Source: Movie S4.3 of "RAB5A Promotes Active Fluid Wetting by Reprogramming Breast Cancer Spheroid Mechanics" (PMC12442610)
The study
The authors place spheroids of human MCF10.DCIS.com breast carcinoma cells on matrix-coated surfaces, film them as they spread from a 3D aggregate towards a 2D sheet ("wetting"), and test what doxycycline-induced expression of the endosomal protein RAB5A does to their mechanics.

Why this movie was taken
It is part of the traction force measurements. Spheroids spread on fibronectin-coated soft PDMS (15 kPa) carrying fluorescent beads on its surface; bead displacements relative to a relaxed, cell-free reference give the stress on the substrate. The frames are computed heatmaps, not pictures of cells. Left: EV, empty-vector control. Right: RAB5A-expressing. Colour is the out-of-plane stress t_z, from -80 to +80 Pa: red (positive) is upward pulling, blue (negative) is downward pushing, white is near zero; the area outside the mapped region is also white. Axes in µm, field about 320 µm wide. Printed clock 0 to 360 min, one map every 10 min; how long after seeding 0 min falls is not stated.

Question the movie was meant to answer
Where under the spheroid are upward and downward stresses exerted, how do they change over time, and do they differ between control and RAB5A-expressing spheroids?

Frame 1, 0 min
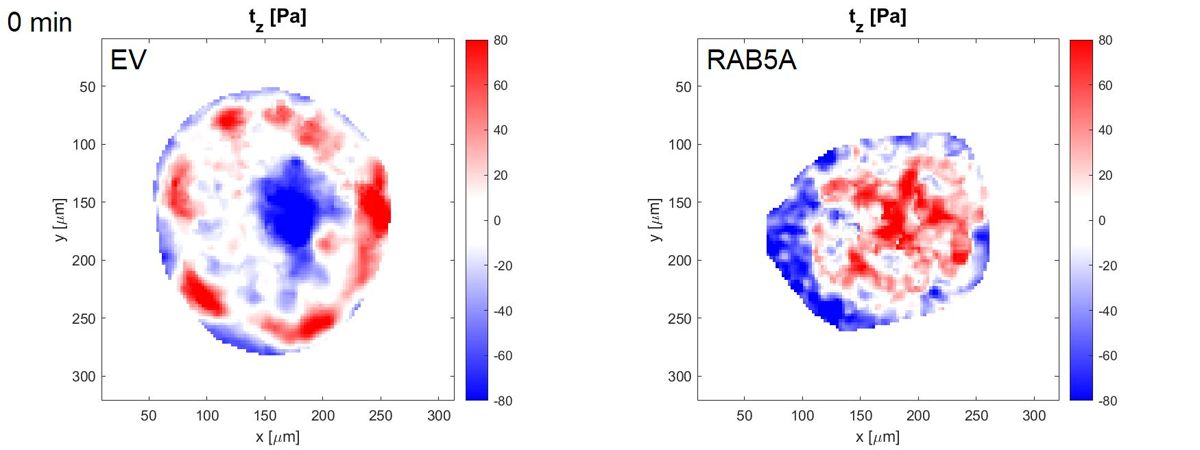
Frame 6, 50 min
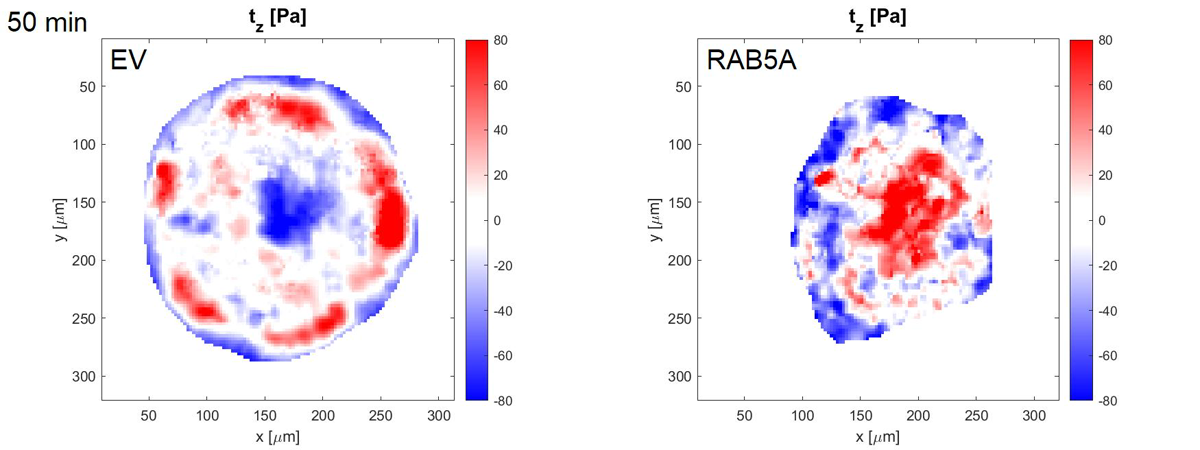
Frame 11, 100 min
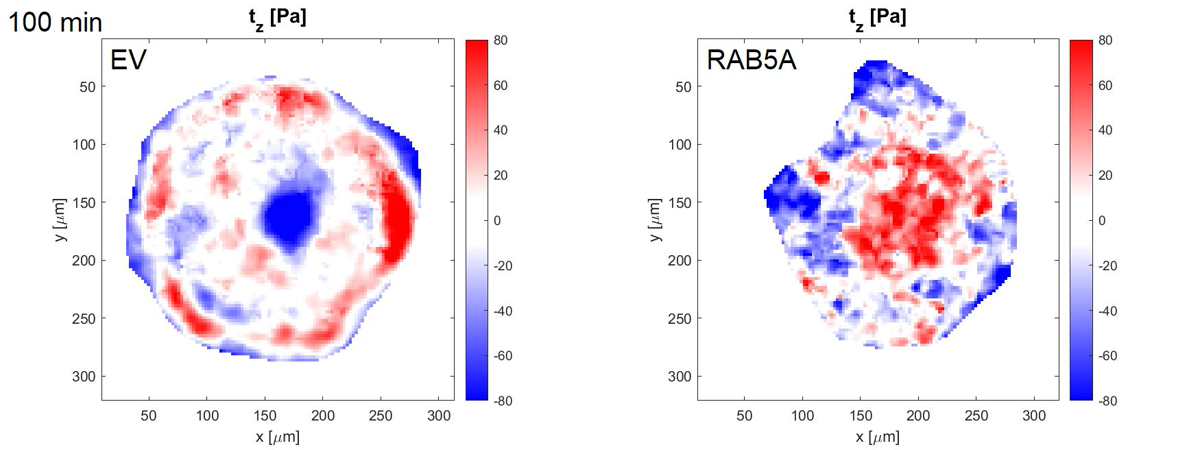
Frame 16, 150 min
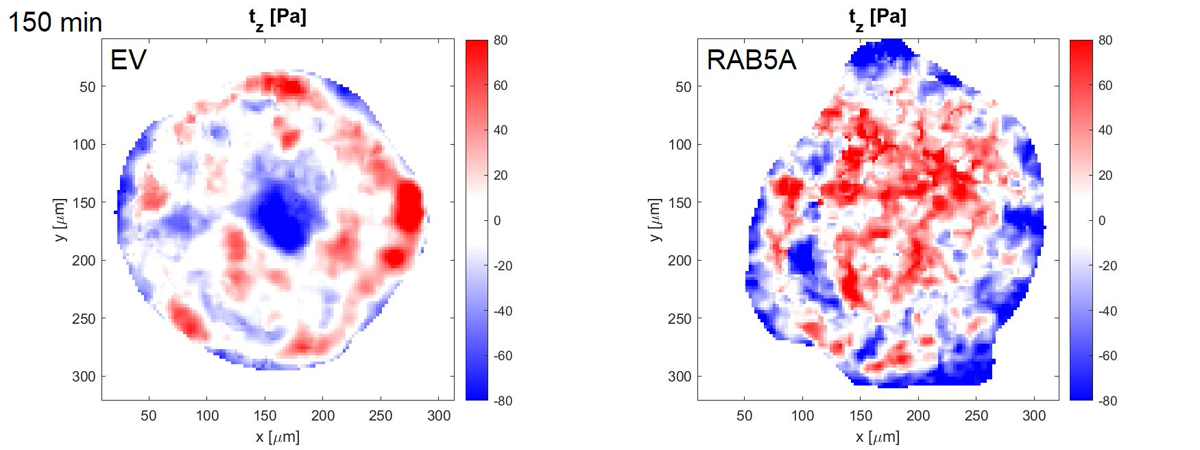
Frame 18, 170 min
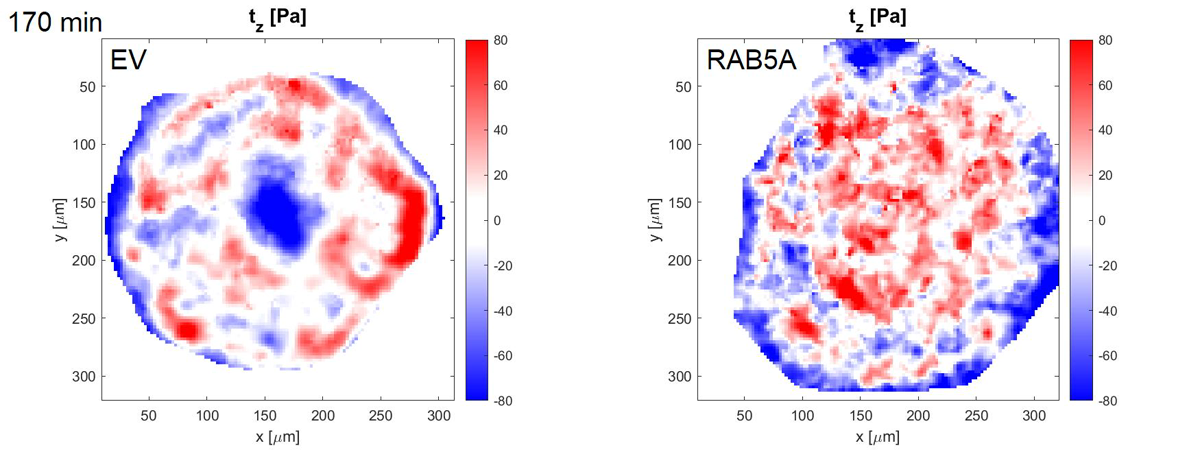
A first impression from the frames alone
RAB5A spheroid has inverted vertical force polarity: interior lifts the substrate, periphery presses. Seen: from 0 to about 170 min the interior pulls up, often at the colour limit, while the margin and lobes press down. The control shows the opposite over the same period. Established: a droplet with surface tension and internal pressure should pull up at its contact edge and press in the middle. Inference: RAB5A cells may contract upward through basal adhesions under a dome while weakly gripping edge lobes are pressed flat. The spheroid may instead have poor central contact or act as an apically contracting cap. A simple tilt is unlikely because pressing follows lobes in several directions. A curved reference error remains possible, with one spheroid per condition.

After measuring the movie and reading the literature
RAB5A spheroid core lifts; paper already shows it
For about the first three hours the middle of the one RAB5A-expressing tumour spheroid filmed pulls the soft surface up, while the middle of the one control pushes it down; the paper already reports this, and both spheroids press down at the outermost rim, so they are not mirror images.

What could not be tested comes first. There is one spheroid per condition, no cell-free vertical stress field, and no height, adhesion or myosin data for the same spheroids. The cause is therefore inferred.

A cell aggregate spreading like a drop should pull its surface up at the edge and press it down in the middle. The control does: its core presses in 37 of 37 maps (-34 to -64 Pa) and the belt inside its edge lifts in 18 of the first 18. The RAB5A core instead lifts in 18 of 18 maps up to 170 min, at +26 to +56 Pa, fading to about zero by 240 min. This is not noise or tilt: successive maps correlate at 0.71-0.85, and a plane explains at most a fifth of the variance. It also survives re-zeroing inside the region that carries horizontal traction (18/18 against 0/18), and it holds at overlapping footprint areas. In a few RAB5A maps, though, up to 19% of random discs were as extreme as the core.

'Inverted polarity' is too strong. The outermost rim presses in 18 of 18 maps in both spheroids, more deeply in RAB5A. What differs besides the core is the belt: the RAB5A belt shows no sustained lift. As displayed it is weakly positive in the first five maps; re-zeroed it is slightly negative in all 18 (-3 to -13 Pa), and strongly loaded edge pixels are near zero.

Two facts limit the mechanical reading. Vertical stress sums to almost zero in every map, as both physics and a Fourier solution give, so a pressing rim obliges a positive interior. And the deepest pressing in both spheroids lies just outside the displayed horizontal traction. It may be thin lobes, as seen on glass, or a reconstruction effect.

The source paper already reports the core. Its text says the RAB5A core 'even showed upward tractions at early stages'. Figure 4d prints the maps, 4e the radial profiles, and 4g pools three experiments at about +10 to +13 Pa against about -50 Pa. The filmed example is stronger than the pool. Softening, the paper's reading, explains loss of the push better than a true lift. The supplementary legends show no further vertical stress data.

The finding is real for the core in this pair, overstated for the margin, and published. The small remainder, horizontal edge pulling without sustained lift, is one spheroid and partly visible in Figure 4e.

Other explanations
1. Zero-sum reconstruction or masking (about 40% for the rim and for the size of the lift). For: mean t_z about 0 in every frame; Fourier solution; rim pressing in both conditions where displayed in-plane traction is about 0. Against: core signs stay opposite after re-zeroing inside the in-plane footprint (18/18 and 0/18); real force balance also needs a near-zero sum.

2. Reference curvature or tilt (about 10%). For: a bowl explains part of the 36-61% fit in RAB5A, frames 1-18. Against: the bowl term falls from -163 (f1) to -22 (f22) against one final reference, and plane removal leaves the core positive. Time-varying focus error is not excluded.

3. Active basal lift under a dome with weakly gripping lobes pressed flat (first reader; about 20%). For: lobes and a peripheral actin belt in RAB5A spheroids on glass; strongly loaded core pixels (in-plane >250 Pa) lift in 18/18. Against: no height, adhesion or myosin data for this spheroid; lobe pressing overlaps near-zero in-plane traction.

4. Poor central contact (about 5%). A non-contact centre cannot transmit upward stress, and RAB5A core pixels include in-plane traction >250 Pa in every frame.

5. Footprint size or stage (about 10% of the difference). RAB5A starts smaller (19,900 against 34,000 µm2), but at overlapping areas (RAB5A f11-16, 35,900-52,400 µm2; EV f1-18, 34,000-51,900 µm2) core signs are opposite in every map. Stage matched otherwise was not testable.

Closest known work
PMC12442610 (source, opened): nearest; same movie, same core sign change, plotted and tested. Left over: belt and rim detail.

PMC3762859 (opened at passages): single migrating cells pull up at front and back and push down under the centre, like EV and opposite to RAB5A; single cells, not spheroids.

PMC11285874 (opened at passages): spreading aggregates as active drops, traction elevated at the periphery; no vertical stress map in the passages read.

The source's reference 17 for a pressing core and lifting edge was not found by search and not read.

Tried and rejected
Tilt: a plane explains at most 20%, core stays positive after removal. Noise: consecutive RAB5A maps correlate 0.71-0.85. Fixed bowl: fades against the same reference. Offset from the area outside the in-plane footprint: core and belt signs hold after re-zeroing. Footprint size: opposite signs at overlapping areas. 'Exact mirror image': rejected, both rims press. Flipped sign in one panel: not favoured, both rims are negative, but not testable from the movie. RAB5A blue patches at 330-360 min: core only about -4 to +1 Pa, and the sheet has left the field.

